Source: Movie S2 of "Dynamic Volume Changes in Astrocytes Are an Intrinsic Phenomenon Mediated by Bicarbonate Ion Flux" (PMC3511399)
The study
The authors use two-photon imaging of living hippocampal slices from 17–22-day-old male Sprague Dawley rats to ask whether astrocyte volume responds to non-pathological stimuli, and whether bicarbonate movement has a role. They measure the area of astrocyte somas and initial primary processes in projected images.

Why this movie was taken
It tests activation of GABA-A channels, which can pass bicarbonate and chloride. Astrocytes in the CA1 stratum radiatum are labelled with the dye SR101, shown here in green (display colour; the emission is red). It marks the cells and is not an activity sensor. Single panel; each image should be a maximum projection of a z-stack (1 µm steps), taken more than 50 µm below the slice surface. The first frame is labelled ACSF (control bath solution), 0mins; the last is labelled +muscimol, 40mins. Muscimol, a selective GABA-A agonist (20 µM in the methods), was added at time zero and images were taken every 10 min for 40 min, so some of the 8 file frames are repeats. Bath about 25 °C. No scale bar visible; acquisition was 0.29 µm/pixel, but the movie may have been rescaled.

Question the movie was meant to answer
Does the size of the astrocytes change during muscimol application, and if so, in which direction and when?

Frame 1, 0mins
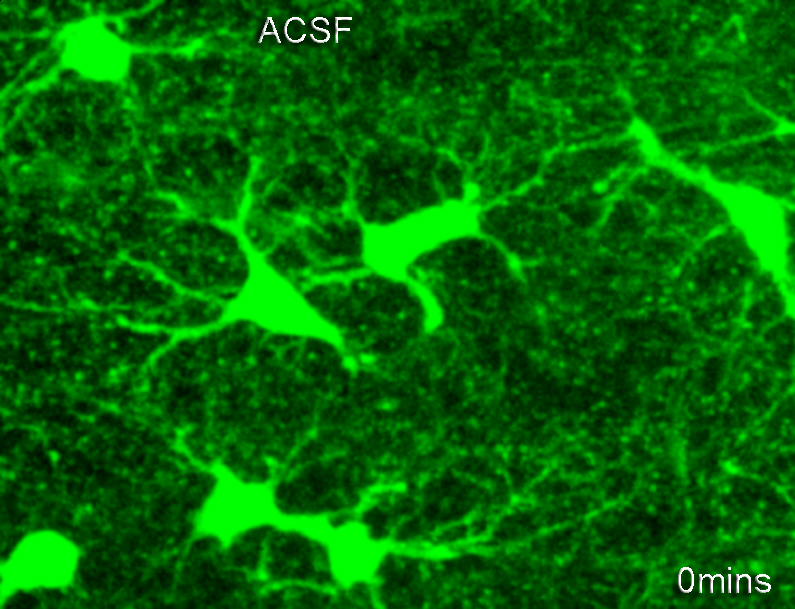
These astrocytes of the CA1 stratum radiatum are in their resting, control state, giving the baseline against which any volume change will be judged. SR101 fills about seven somas, some cut by the field edge, and their primary processes, which taper and branch into the neuropil. The punctate haze between them is probably fine astrocyte branches too thin to resolve. The darker areas hold mostly unlabelled neuronal dendrites, axons and synapses.

Astrocytes take up potassium and transmitter, and move bicarbonate through carriers such as NBCe1. Water follows net solute movement, so cell volume reports the balance of ion fluxes. From other work, astrocytes express GABA-A receptors and keep chloride high through NKCC1, so opening these channels tends to let chloride and bicarbonate out, which would favour shrinkage. Muscimol also acts on neurons, and the resulting potassium release or pH shift could instead drive astrocytes to take up solute and swell. The experiment tests which effect prevails.

The somas now have smooth, angular outlines and the processes are continuous, without the beading or ballooning expected of injured cells. A single frame cannot show whether volume is steady, and because the somas are display-saturated, a brightness change could shift their apparent edges.

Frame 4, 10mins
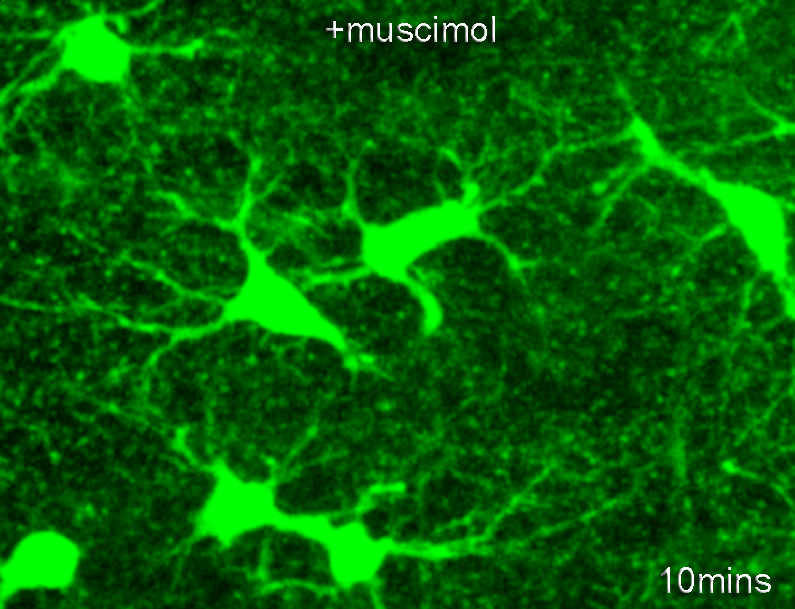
Ten minutes into muscimol, the astrocytes are holding their volume: somas and primary processes keep nearly the same outlines, with no consistent swelling or shrinkage across the cells. Any change is too small to judge by eye, especially with saturated somas. A few thin branches look clearer and others fainter, such as those beyond the tip of the triangular soma, but these mixed changes fit a slight shift in imaging depth better than branch growth or loss.

This argues against a large, rapid volume response, but does not show that the GABA-A channels are closed. Chloride and bicarbonate leaving through them would carry out negative charge, so sustained solute loss also needs a cation, mainly potassium, to leave. NKCC1 could replace lost chloride, and potassium released by neurons could offset shrinkage. Alternatively, muscimol may still be building up at this depth, more than 50 µm into the slice. A slower response remains possible.

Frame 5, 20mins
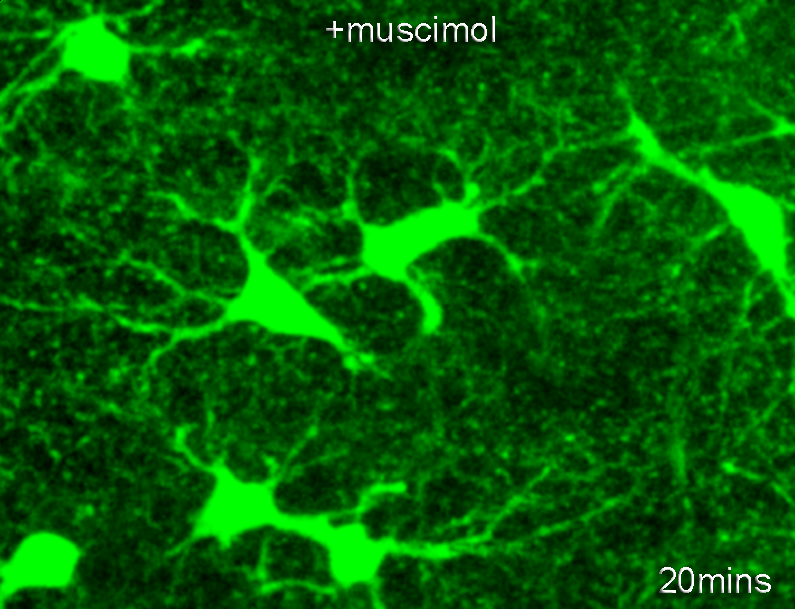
The astrocytes now look slightly smaller in outline, and they do so together: after twenty minutes of muscimol each measured soma with its thick initial processes covers about 4–8% less area than in control solution. The corner soma is most affected, with a flatter top edge, and the triangular soma, its elongated neighbour and the joined pair below share the direction. No process balloons or beads.

A shared inward change is what net solute loss would give, with chloride and bicarbonate leaving through GABA-A channels, potassium leaving to balance charge, and water following. That loss would have to outrun uptake through carriers such as NKCC1, and any potassium from neurons is not causing a net swelling. The reading is not secure, because the haze of fine astrocyte branches has dimmed by about 12%, and a dimmer saturated soma also seems to draw in its edge. Allowing for this dimming leaves a smaller outline only in the corner cell. The astrocytes are therefore either beginning a small, slow shrinkage or holding their volume while the dye signal falls.

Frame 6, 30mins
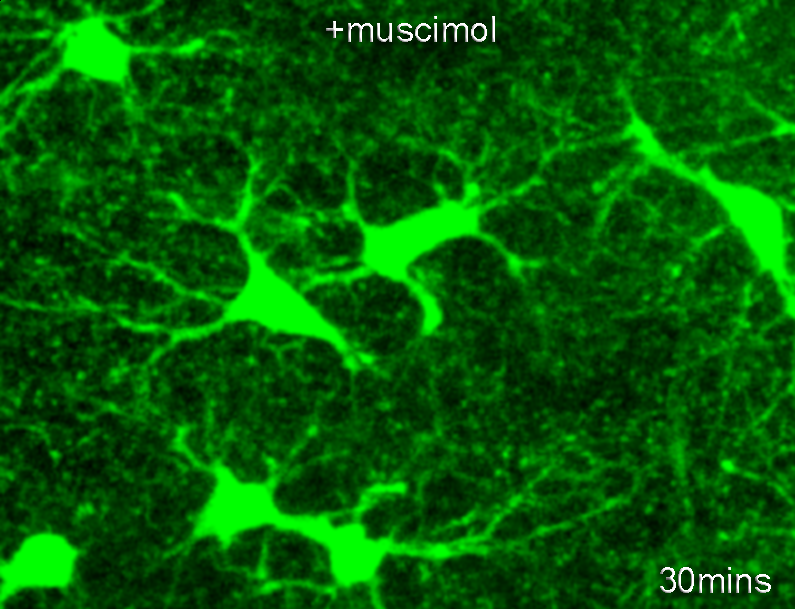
The astrocytes are shrinking a little further, and this interval gives the best evidence that the change is real. Every measured soma loses another 2–4% of its area, bringing the group to about 9% below control, while the haze of fine branches dims by only about 1%, so fading explains little of this step. The corner soma has drawn its free edge inward and is about 13% smaller; the triangular and elongated somas have each lost about 7%. Nothing swells, and the branching pattern is intact, so a general swelling response to neuronal potassium looks unlikely.

A slow loss of chloride and bicarbonate through GABA-A channels, with potassium leaving to balance charge and water following, would produce this direction and pace. From other work, GABA-A activation does drive chloride out of CA1 astrocytes (PMC3764636), but no ion flux is visible here. Much of the total since control could still be dimming of saturated edges, and a small change in imaging depth could trim these edges too, so the size of the shrinkage is less certain than its direction.

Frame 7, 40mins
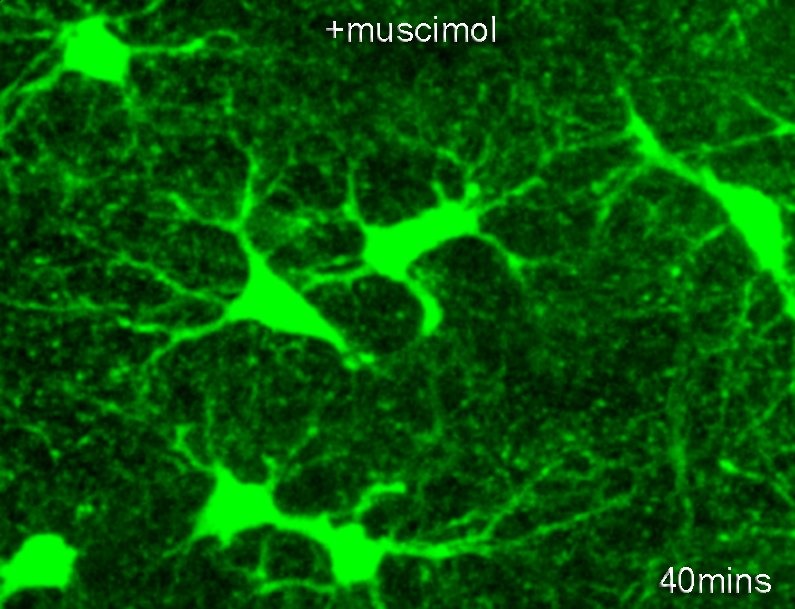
The astrocyte outlines keep contracting in the presence of muscimol, with no sign of swelling, recovery or a plateau. Each measured soma is a further 2–4% smaller than at 30 minutes, putting the cells about 10–17% below their control area. The corner soma has lost most, and the elongated soma and joined pair now lie within a few percent of the triangular one. The primary branches remain in place without beading, which argues against injury.

A continued decline would fit anion efflux through GABA-A channels that still exceeds uptake through carriers such as NKCC1 and NBCe1, with carbonic anhydrase probably replenishing the bicarbonate that leaves. Yet the fine-branch haze dims by about another 5% in this interval, enough to account for most of the apparent step, so true volume could already be levelling off. Over the whole exposure only the corner soma stays clearly smaller, by roughly 7–9%, once the dimming is allowed for. The thicker processes narrow by only about 3% by a width measure that does not depend on brightness. The astrocytes probably have shrunk, but by less than the bare outlines suggest.

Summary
Astrocytes set their volume by balancing ion entry and exit, with water following. GABA-A channels can pass chloride and bicarbonate, so opening them could cost an astrocyte solute if a cation, mainly potassium, also leaves. Uptake through carriers such as NKCC1 and NBCe1, or potassium released by neurons, could offset that loss.

At 0 min, in control solution, about seven SR101-filled astrocytes had full somas and continuous, branching processes. At 10 min of muscimol their outlines were unchanged within about 2% on average. At 20 min the measured somas with their thick processes covered about 6% less area, at 30 min about 9% less, and at 40 min about 12% less, with every measured cell moving in the same direction. Primary branches stayed in place without beading, so the cells did not look injured. A slow, sustained solute loss fits this sequence, but the movie shows neither ion flux nor channel opening.

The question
The astrocytes appear to shrink. The outlines are smaller from 20 min, decline through 40 min, and show no swelling, recovery or plateau, though muscimol is never washed out. The size is uncertain, because the fine-branch haze dims in parallel, by 7, 12, 13 and 17% at 10, 20, 30 and 40 min, and dimming makes saturated edges recede. Allowing for it leaves little average loss, but the corner soma stays 7–9% smaller. Two findings favour real shrinkage: between 20 and 30 min all measured cells lose 2–4% with almost no dimming, and the thicker processes narrow by about 3% by a brightness-independent width.

In the companion movie, astrocytes in raised potassium swell by about 17% in area after 40 min by the same measure and return close to baseline after washout. Their haze shows no net fading over 100 min, so repeated imaging need not shrink or bleach these cells. That is a different slice, so unsaturated images and a time-matched slice without drug are still needed.

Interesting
1. The corner soma loses about 17% of its area by 40 min, against 10–12% in the other measured cells, and is the only one clearly smaller after allowing for dimming. It could have more GABA-A receptors or weaker ion uptake, but the field edge cuts it, and a local tilt or depth change could do the same. Confidence is low. Measure unsaturated three-dimensional volumes per cell, then stain for receptor subunits and NKCC1.

2. The haze of fine branches dims by about 17% over 40 min. Water loss alone would concentrate the dye, so dimming does not itself show that fine branches shrink; bleaching, dye loss, focus drift or altered light scattering could cause it. In the companion movie, haze brightness rises and falls roughly with swelling, so it may partly follow tissue volume. Confidence in the dimming is high, in its cause low. Use a membrane-targeted label and a vehicle control, and measure extracellular space by TMA diffusion.

3. The astrocytes appear to meet: the lower pair is joined by a thick bridge, and the triangular and elongated cells by thinner processes. From other work, chloride leaving CA1 astrocytes through GABA-A receptors is shared across the gap junction-coupled network (PMC3764636), which could help explain why the cells change together. Confidence in the apparent contacts is moderate, though projection can create overlap; coupling here is a guess. Test it with dye filling through a patch pipette and connexin 43/30 knockouts.

